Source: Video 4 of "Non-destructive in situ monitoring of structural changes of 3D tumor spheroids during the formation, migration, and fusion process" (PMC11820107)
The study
The authors build a low-cost device, a first-surface mirror held in a 35 mm petri dish by a 3D-printed, magnet-coupled handle and frame, so that an ordinary inverted microscope can image cell cultures from the side (x-z plane) as well as from below (x-y plane). They use it on human prostate cancer DU 145 cells.

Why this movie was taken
It follows the side profile of cells after seeding. About 10,000 DU 145 cells (labelled in the opening frame) were placed in one micro-well of 2% agarose, and the dish was filmed in a live-cell monitoring system. There is one panel, the side view, in transmitted light; no drug treatment or fluorescent marker is described, and the blue-grey tint is not a stain. The text says the recording covers 60 h, but the last frame is labelled 72 - 80 h; the frame interval is not stated. Scale bar 100 µm.

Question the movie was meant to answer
How do the side profile, width and height of the cell population in the well behave over time after seeding?

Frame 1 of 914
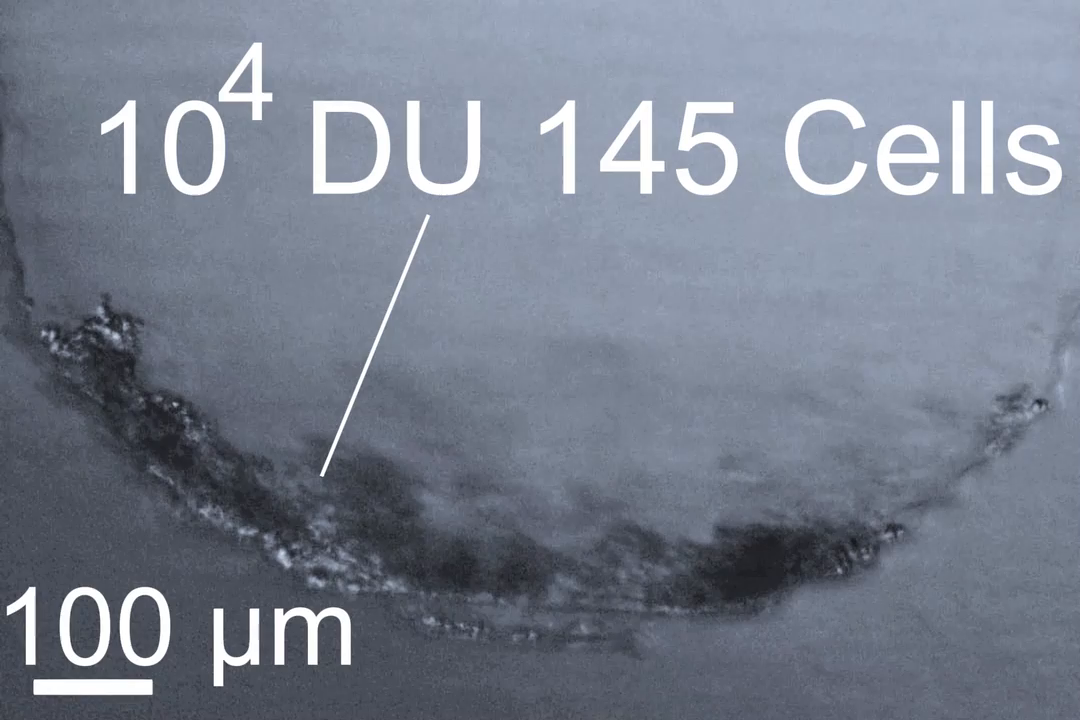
The system is a population of DU 145 cells, a human prostate carcinoma line, resting in a concave agarose micro-well. Agarose offers integrins almost nothing to grip, so cells that would spread on plastic are left mainly with one another. In other non-adhesive cultures, settled cells first touch loosely, then bind through cadherins, and actomyosin tension pulls the sheet into a compact, rounded aggregate; proliferation and death then alter its size. The side view tests how far these cells follow that course, because it reads width and height directly: contraction should narrow and thicken the population, whereas weak cohesion would leave it spread.

At this point the cells have sedimented but not organised into a spheroid. They line the curved floor as a loose crescent roughly 850 µm across, mostly some 50-100 µm thick, and its shape is set by the well and gravity rather than by tissue tension. Coverage is uneven: a thick bank of cells climbs one wall, while the opposite wall carries only a thin trail and a small cluster. The ragged upper surface and granular texture, probably individual rounded cells, suggest little compaction. The dark patches are probably thicker or out-of-focus cell masses scattering transmitted light, so they say nothing about viability.

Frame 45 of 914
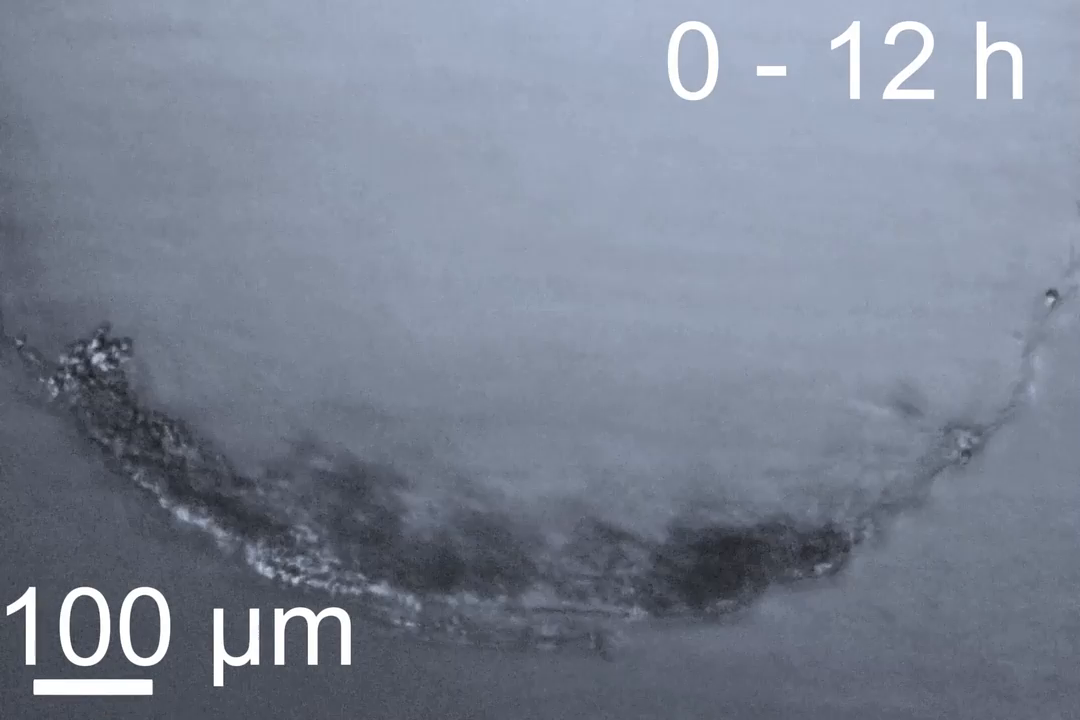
The cell layer is beginning to draw in at its margins but is not yet rounding up. The first part of this interval is a held still, so the change appears abruptly once the 0-12 h recording plays, and no rate can be read from it. Allowing for a small drift of the whole well, the upper end of the thick bank and the cluster on the opposite wall both sit roughly 30-40 µm further down and inward. The main mass narrows from about 720 to 680 µm, not counting the trail and cluster on the opposite wall.

Gravity could produce this alone, because poorly anchored cells can slide down smooth agarose; early cell-cell adhesion with weak actomyosin pulling would look similar. The centre has not clearly thickened and the upper surface is still ragged, so passive settling is at least as likely as contraction. The trail linking the wall cluster to the main mass persists, and a few particles, probably cells, remain higher on the wall, outside the main mass.

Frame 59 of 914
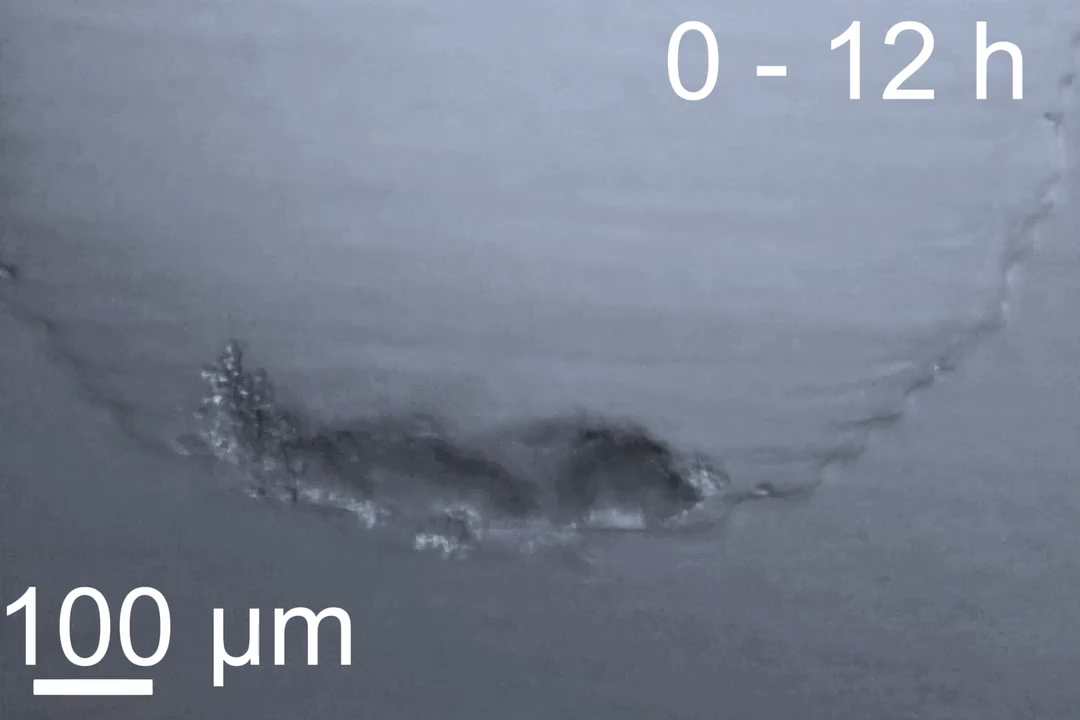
The cell layer is now contracting as a cohesive tissue rather than simply settling. Still within the first 12 h, both margins retreat down the agarose and the population narrows steadily from about 680 to 450 µm, in a little over an hour if the frames are evenly spaced.

The edges also lift: one end becomes a smooth dome, roughly 75 to 95 µm thick, while the opposite bank leaves bare wall behind it and its tip stands upright. Sliding alone would leave cells draped along the wall, so this change favours contraction over the passive settling I judged at least as likely before. Cells probably bind through cadherins and transmit actomyosin tension across the sheet, against little resistance from agarose. In other work, DU 145 spheroids carry more E-cadherin than flat cultures of the same cells [PMC6406374]; nothing in this movie reports it.

Compaction is uneven: the upright margin remains granular, probably loosely attached rounded cells, and a dip separates the two thicker regions. The wall cluster is no longer distinct, but its fate is unclear. The well itself shifts, so only relative movements count.

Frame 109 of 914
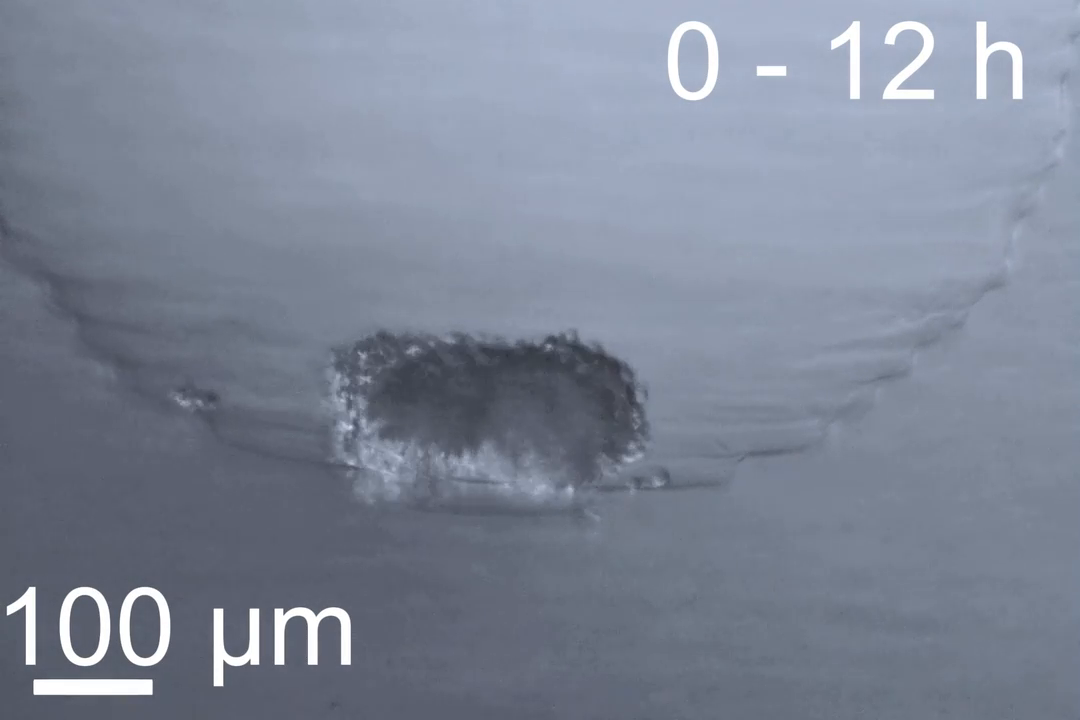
The DU 145 population has rounded up from a spreading sheet into one compact aggregate, still within the first 12 h. Its width falls from about 450 to 270 µm while its height rises to roughly 130-140 µm. Most of the narrowing comes early, down to about 300 µm in the first 20 frames or so (about 2 h if evenly spaced), with only slow tightening afterwards, as if tissue tension is now opposed by crowded cells resisting further packing.

The dip between the two thicker regions fills, and the upright granular tip first stands as a knob, then sinks into the top. Cells are probably rearranging under cadherin adhesion and actomyosin tension, which together minimise exposed surface. The silhouette's area stays about the same, so this looks like redistribution rather than growth.

Stragglers behave differently on the two sides. As the bank retreats it leaves a small cluster of cells on its wall, which then barely moves. On the opposite side, several small rounded clumps descend the wall and gather on the floor beside the aggregate. Gravity therefore still carries some loose cells, though it cannot explain how the main mass thickens. Compaction is incomplete: the profile is a flattened block, and its rim remains granular, probably from loosely bound rounded cells.

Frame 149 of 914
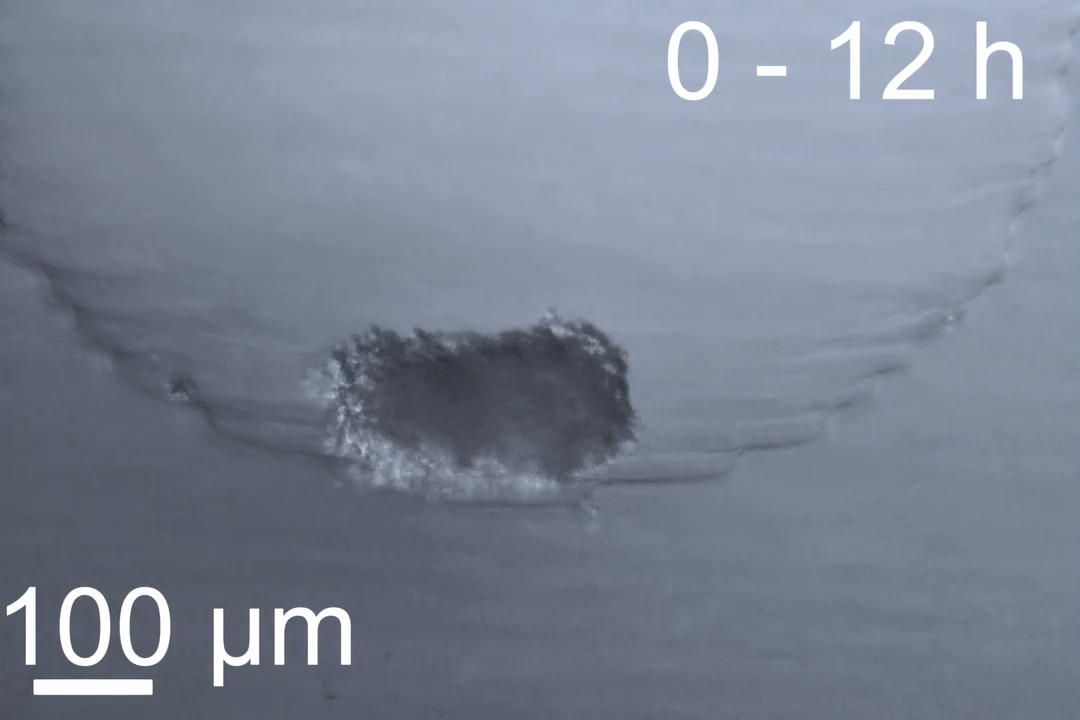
The DU 145 aggregate has stopped narrowing quickly and now mostly shifts and reshapes, taking in its last stragglers on one side. The small clumps gathered on the floor on the side away from the stranded wall cluster coalesce, close the remaining gap and merge with the flank, probably by adhering on contact. Width stays near 260-270 µm and height near 130-150 µm, differences too small to call growth or further shrinkage. This fits the slowing noted before: cortical tension now probably meets resistance from packed cells.

The block tilts while the well floor stays put. First the end nearer the stranded wall cluster sits higher, then the top levels out, and finally the opposite shoulder rises and its lower edge rounds up from the agarose. The aggregate may be pivoting as one weakly anchored body, or uneven contraction may be remodelling each end; this view cannot separate them.

The interior also becomes more evenly dark, consistent with tighter packing or a longer light path through the tissue. The rim stays rough, with small protruding cells or clumps, so a smooth, sealed surface has not formed. The wall cluster becomes slightly more compact in place, without joining the main mass.

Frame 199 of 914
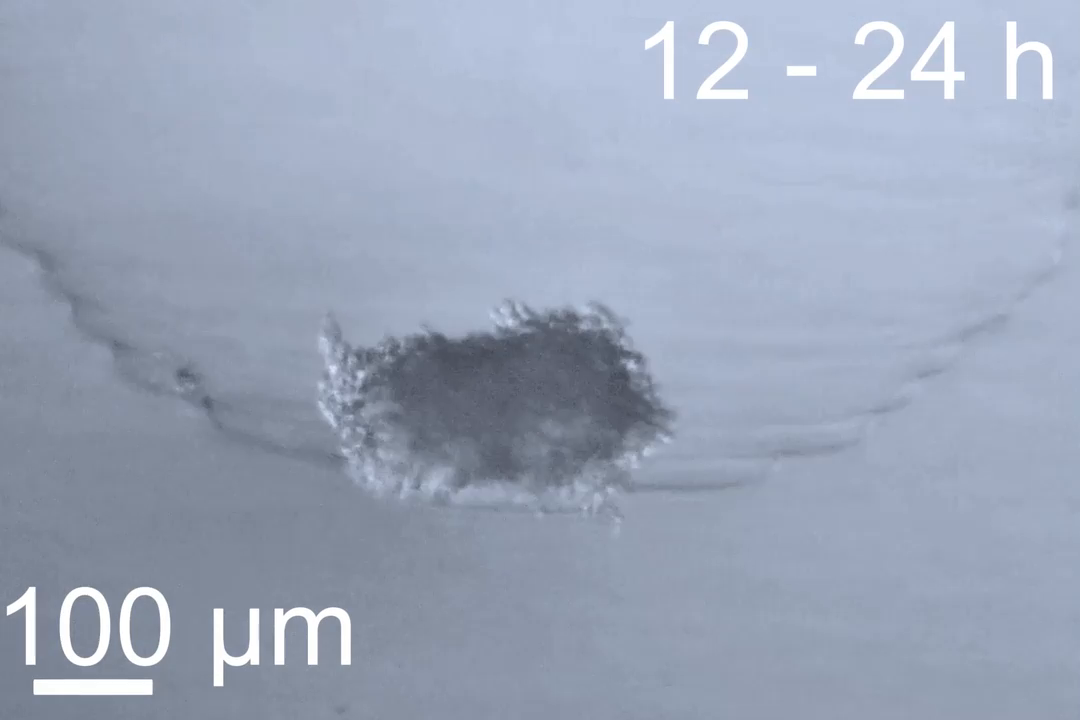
The DU 145 aggregate has stopped contracting, and its surface is becoming looser as the recording enters 12-24 h. The main body keeps its block-like profile, with the shoulder away from the wall cluster still higher. Around it, bright granular cells or clumps stand out further: a ragged crest on that shoulder, a pointed outer flank, and a narrow column about 30-40 µm tall at the opposite end. Width rises from about 275 to 300 µm, mostly late and through these outgrowths.

Surface cells are probably held less firmly than core cells, so they round up and move outward while the core stays cohesive. Division could add cells, and extrusion of dying cells would look similar; transmitted light cannot tell these apart. Part of the widening coincides with an abrupt brightening and possible refocus, so it is not firm evidence of growth. The interior pales, then darkens again around the same time, which weakens my earlier link between darkness and packing. The wall cluster stays in place.

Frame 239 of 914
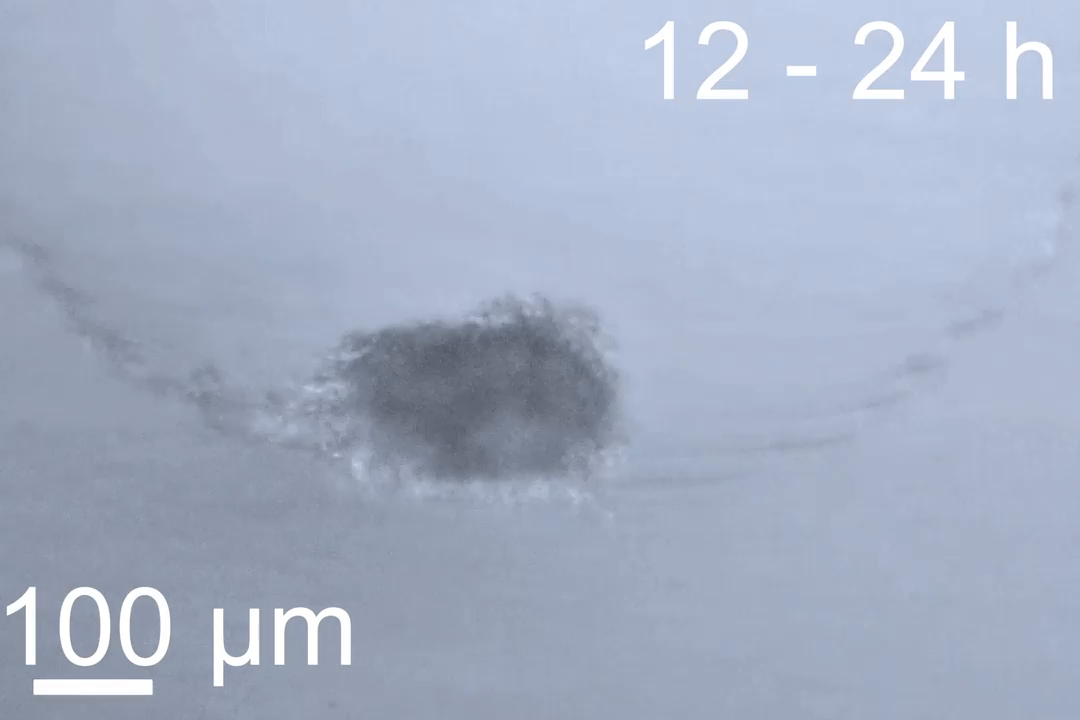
The DU 145 aggregate is still mobile, and its loose surface cells reorganise faster than its core. The upright column facing the wall cluster topples: it leans outward from its base, swings down and comes to lie close above the agarose as a granular strand reaching roughly 60 µm beyond the body, all within about ten frames, or about an hour if evenly spaced. Its cells stay attached to each other and to the flank throughout, so they cohere while offering little stiffness against gravity; no crawling is needed. The strand then begins to shorten.

The opposite flank draws in by about 35-40 µm relative to the floor, and the body shifts slightly toward the wall cluster. Its core narrows modestly to about 240 µm, while height barely changes. Residual actomyosin tension could do this, as could pivoting of the aggregate; if the strand is anchored, it might also pull. No firm bridge to the wall cluster is visible.

The pointed flank I described earlier therefore looks like a transient bulge rather than growth. Focus softens late, so the apparent smoothing of the rim is unreliable, although the flank's retreat began before that.

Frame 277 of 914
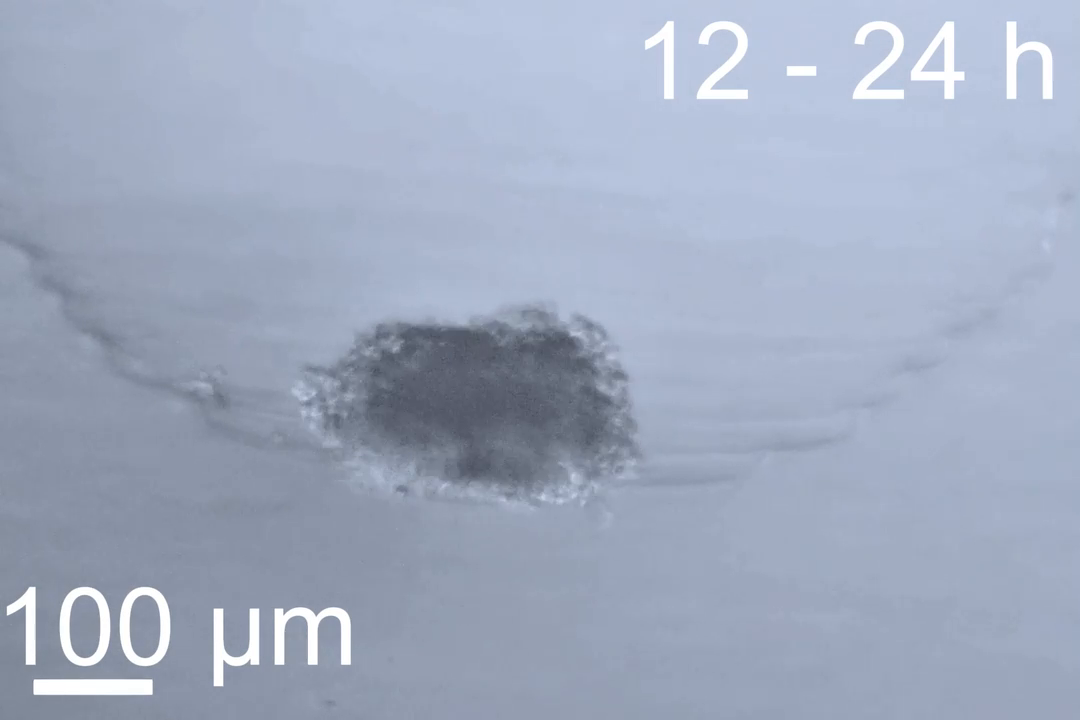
The DU 145 aggregate is holding its overall form while reabsorbing part of its loose surface. The strand toward the wall cluster draws in early by roughly 20-25 µm and rounds into a blunt knob of granular cells, now standing slightly clear of the agarose. Its cells probably still adhere to the flank, so local contraction or rearrangement pulls them together. A clear gap remains to the stationary wall cluster, which argues against an anchored strand hauling the body across.

The opposite flank creeps outward by about 15 µm while the crest lowers by about 10 µm, consistent with slight slumping or local rearrangement; total width stays near 285-300 µm, with no convincing growth. Sharper focus shows that the rough rim was never smoothed: bright, probably rounded cells still surround the dark core. The paler lower part of the core darkens, perhaps as cells redistribute, but refocusing could contribute. Cohesion thus persists inside a surface that remains poorly compacted.

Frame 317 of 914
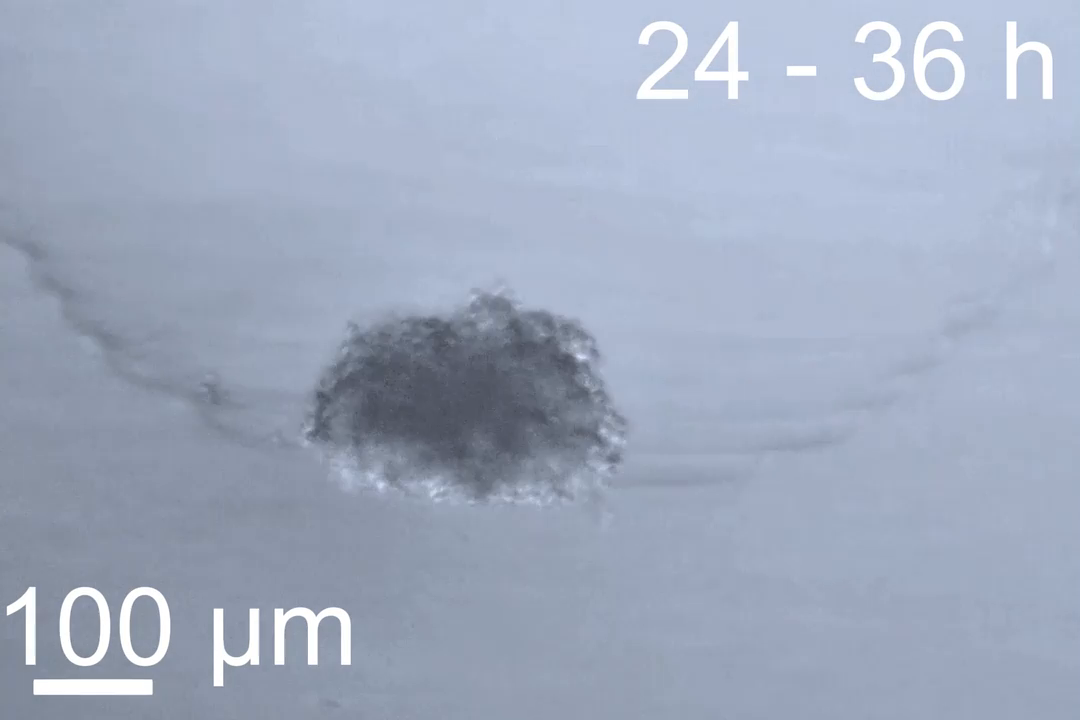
The DU 145 aggregate is rounding up again, from a flat-topped block into a low dome, as the recording enters 24-36 h. The granular knob facing the wall cluster stays prominent at first, then shortens and merges into the flank, which now slopes smoothly to its widest point near the agarose. Its cells were therefore probably still bound to the body and were drawn in by cadherin adhesion and cortical tension, although sagging onto the floor could also contribute.

The shallow dip in the top fills, and a ragged crest builds near the middle, about 15-20 µm higher than before. Total width falls from about 290 to 270 µm while peak height reaches roughly 185 µm, so redistribution explains the change better than growth. The crest may be cells displaced upward, or rounded dividing or dying cells; transmitted light cannot separate these.

Small rounded cells still roughen the rim, so compaction remains incomplete. The core's lower part darkens and then pales again, so its tone is still no guide to density. The wall cluster stays separate.

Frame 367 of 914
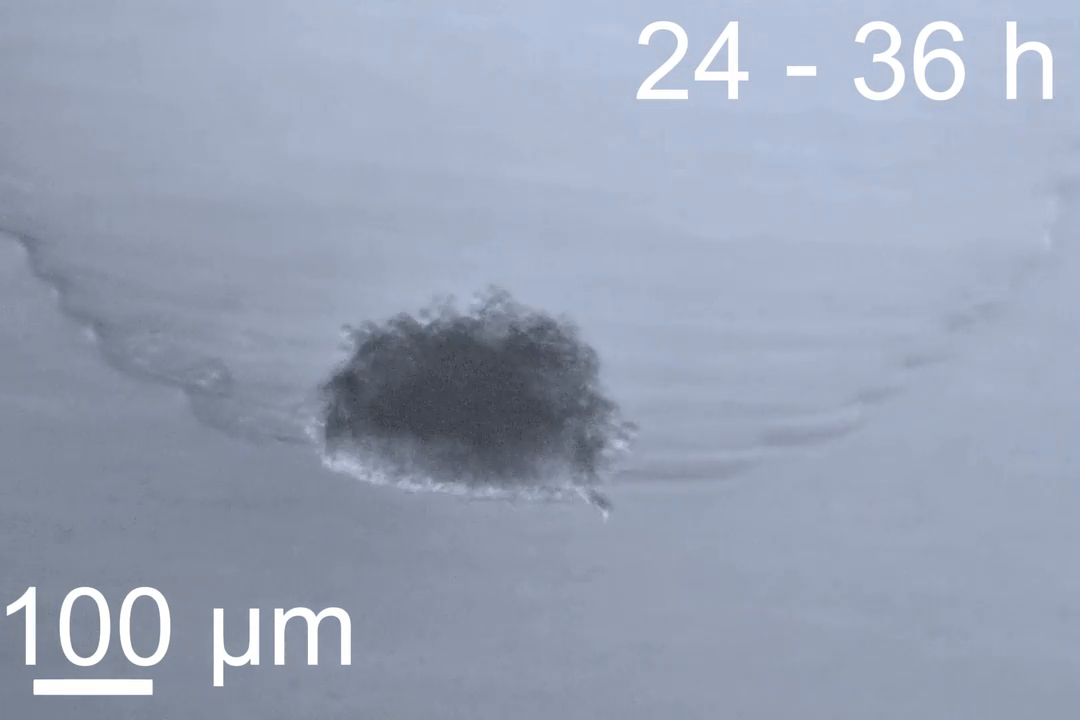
The DU 145 aggregate is holding its domed form, with turnover confined mainly to its surface. Peak height stays near 180-185 µm and width near 270 µm including loose clumps, so neither net growth nor renewed contraction is evident. Adhesion and cortical tension probably still balance the resistance of packed core cells.

The crest persists but its outline keeps changing: a rounded clump gives way to a thin upright projection, then to several small ragged peaks. A small clump also emerges from the flank away from the wall cluster and stays attached. These are probably weakly bound cells shifting over a cohesive core; division, blebbing or extrusion of dying cells could look similar.

Late on, the base becomes a smooth pale band and the core more uniformly dark, but a focus change accompanies this, so it is not evidence of compaction. The tail beneath the far flank was already faintly visible, so it is not new outgrowth. The wall cluster stays separate, now with a paler, broader outline that may reflect loosening or focus.

